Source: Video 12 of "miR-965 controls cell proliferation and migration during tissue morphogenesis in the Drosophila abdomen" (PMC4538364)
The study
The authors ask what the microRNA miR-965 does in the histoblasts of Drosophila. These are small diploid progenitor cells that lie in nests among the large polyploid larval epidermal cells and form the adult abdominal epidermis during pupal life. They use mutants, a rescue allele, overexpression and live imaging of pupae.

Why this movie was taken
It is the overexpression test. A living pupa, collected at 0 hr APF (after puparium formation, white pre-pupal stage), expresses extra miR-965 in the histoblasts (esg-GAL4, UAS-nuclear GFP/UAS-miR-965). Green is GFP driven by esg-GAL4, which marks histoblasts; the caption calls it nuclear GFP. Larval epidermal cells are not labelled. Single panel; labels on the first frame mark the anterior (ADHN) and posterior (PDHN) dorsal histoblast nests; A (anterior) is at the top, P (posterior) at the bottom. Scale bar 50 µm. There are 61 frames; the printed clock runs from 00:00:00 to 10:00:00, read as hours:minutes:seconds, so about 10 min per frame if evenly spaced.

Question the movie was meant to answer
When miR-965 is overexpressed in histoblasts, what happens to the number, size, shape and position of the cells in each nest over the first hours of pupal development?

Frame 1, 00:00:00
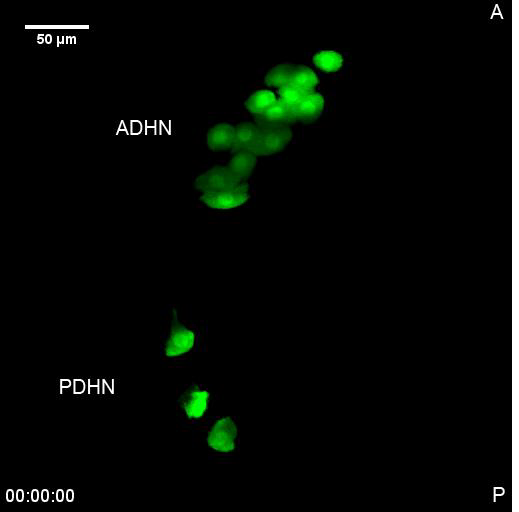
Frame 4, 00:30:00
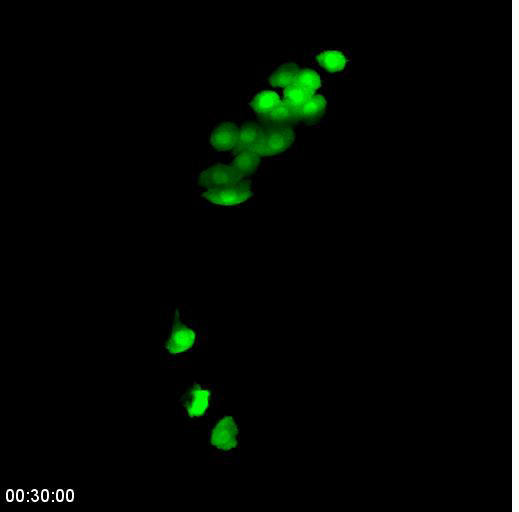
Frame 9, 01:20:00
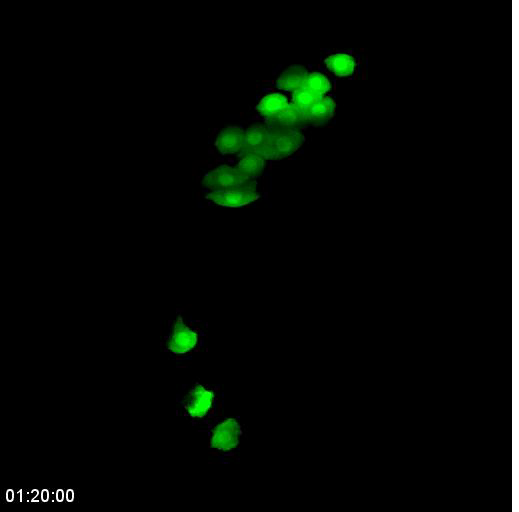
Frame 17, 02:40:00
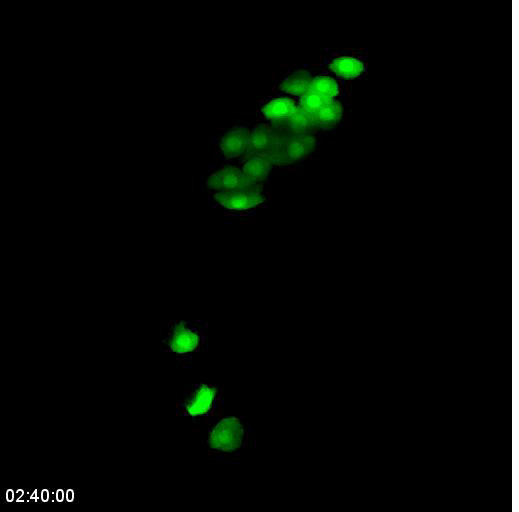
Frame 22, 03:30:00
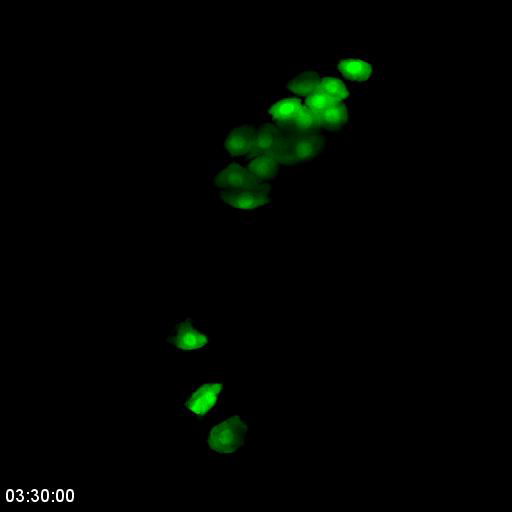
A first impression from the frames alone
Brighter GFP may go with later or failed division, an internal dose series for miR-965. Seen: of the three posterior cells, the weakest at the start (the last one) is the only one to divide (08:10-08:40). The two brighter ones, including the very bright middle cell, stay undivided to 10:00. In the anterior nest, several dim cells in the middle and rear change at 06:30-07:30, while the brightest flank cell of the main nest keeps its nucleus until about 08:40 and divides by 09:20. Established: the same GAL4 drives GFP and miR-965, so GFP roughly reports the dose. Inference: the spread in division times may be dose-dependent release rather than noise. The bright lone anterior cell divides at mid-time and the first probable division is in the bright group, so the trend is imperfect and rests on few cells.

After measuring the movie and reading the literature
No clear link between GFP brightness and division
In this one pupa overexpressing miR-965, the brightness of 13 readable progenitor cells does not measurably predict when each divides, and a control pupa without extra miR-965 shows a bright-divides-later trend of its own, so the pattern cannot be read as a miR-965 dose effect.

Histoblasts wait in G2 and need String (Cdc25) to divide. Extra miR-965 lowers string in bulk RNA (Fig 6B). One GAL4 drives both GFP and miR-965, so the first reader asked whether brighter cells divide later, as an internal dose series.

What cannot be tested comes first. There is one overexpression pupa, a display-scaled movie with clipped nuclei, and no miR-965 or String reporter. Mechanism is untested here.

The events cited are mostly correct. Of three posterior cells only the dimmest divides, at about 08:40; Fig 6C, panel M3, shows the same pair. Bright flank cell P3 divides late, by 09:20.

The trend does not hold up when every readable cell is scored. By 10 h the nucleus breaks down in 5 of 7 bright and 5 of 6 dim cells. One of the brightest cells is among the first, with daughters at 07:00; one of the dimmest keeps its nucleus to the end. Rank correlation between brightness and breakdown time is 0.12 over 13 cells (p 0.70) and -0.02 over 10 anterior cells (p 0.95). Other brightness measures agree.

This is weak evidence of absence. The bootstrap interval runs from -0.45 to 0.85, only a correlation of about 0.7 could have been detected, and 41 cell pairs fit the finding against 27 that do not. Dropping the one dim undivided cell raises the correlation to 0.24-0.45, still not significant.

The control matters most. In Video 1, without UAS-miR-965, 14 anterior cells give 0.75 (p 0.003), or 0.59 (p 0.03) on frame 1 alone. Brightness and distance from the nest centre go together there (0.77) and cannot be separated. The control's posterior cells do not follow the trend, rescue is weak (0.34, p 0.23), and the control and overexpression correlations are not shown to differ. What stands is narrow: a bright-later pattern can occur without extra miR-965, so here it cannot be read as dose. That meets the reader's refutation condition in one pupa.

The nearest known result is the dose-dependent, String-based G2 stall caused by JNK in wing discs (PMC6389326). Even a true effect would be a new case of a known kind, and nothing positive is left as new. I put about 75% on no meaningful brightness effect in this movie. A side note: 10 of 13 scored cells do break down, late, where the paper writes 'arrested'.

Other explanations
1. True dose-dependent release by miR-965 through String. About 10%. For: one GAL4 drives both transgenes; in bulk RNA miR-965 is up about 3-fold and string down (Fig 6B); posterior trio and P3. Against: no measurable correlation in 13 cells, P2 and M4, and a trend in control Video 1 without UAS-miR-965. The mechanism is untested here.

2. Nest position rather than miR-965 (rim cells late and brighter). About 40% as the source of the control trend; compatible with the best explanation. For: in the 14 anterior control cells, distance from centre goes with time (rho 0.75, p 0.002) and with brightness (rho 0.77). Against: brightness and distance cannot be separated (partial correlations 0.43 and 0.40), and there is no distance effect in the overexpression nest (rho 0.10, p 0.77, n=10).

3. Brightness artefact: clipping, cell height, overlap, nuclear GFP dispersing near mitosis. About 30% as a contributor. For: 7 of 14 control anterior nuclei clipped on frame 1; control rho 0.34 (p 0.23) with the cytoplasmic ring. Against: the unclipped disc still gives 0.73 (p 0.03) in the 9 control cells breaking down after frame 4.

4. The two non-dividing posterior cells are sick or not histoblasts. About 15%, untested; the middle one is irregular and very bright.

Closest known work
PMC4538364 (source, opened): same movie; miR-965 lowers string and blocks division at nest level. No per-cell dose claim.

PMC6389326 (opened): nearest known idea. JNK gives a dose-dependent G2 stall through loss of String in wing discs; reporter activity scales with the share of cells in G2. Differs in signal, tissue and scale.

PMC2672598, Ninov et al. 2009 (opened): histoblasts leave G2 through ecdysone-dependent string transcription; early divisions are metasynchronous. No graded miRNA dose.

PMC5953539 (opened): tracheal progenitors pause in G2 despite expressing String, through ATR/Chk1.

PMC8967408 (search hit, not opened): matrix degradation initiates histoblast divisions.

What is left as new: nothing positive. Only an unproved per-cell miR-965 dose effect, which would be a new case of a known kind.

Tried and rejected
Automatic tracking failed (run error) and was replaced by hand anchors with local peak refinement. The spot-contrast trace was useful for M4 but gave no clean breakdown frame for R1 or P3, so times are eye calls. Four brightness measures, nest by nest, with and without M4, with ambiguous cells sampled, a within-nest permutation, a bright/dim split and a bootstrap gave no significant trend in the overexpression movie.

Against my own reading: averaging frames 1-3 in the control includes cells already breaking down and inflates its trend (anterior 0.75 falls to 0.59; all cells 0.56 falls to 0.41, p 0.11, on frame 1); the control ring measure is not significant; control and rescue posterior cells do not follow the trend; the control-minus-overexpression difference is not significant; concordant pairs outnumber discordant ones in the overexpression movie (41 to 27). An earlier draft said the control trend was stronger than the overexpression one; that comparison is not established and has been withdrawn.

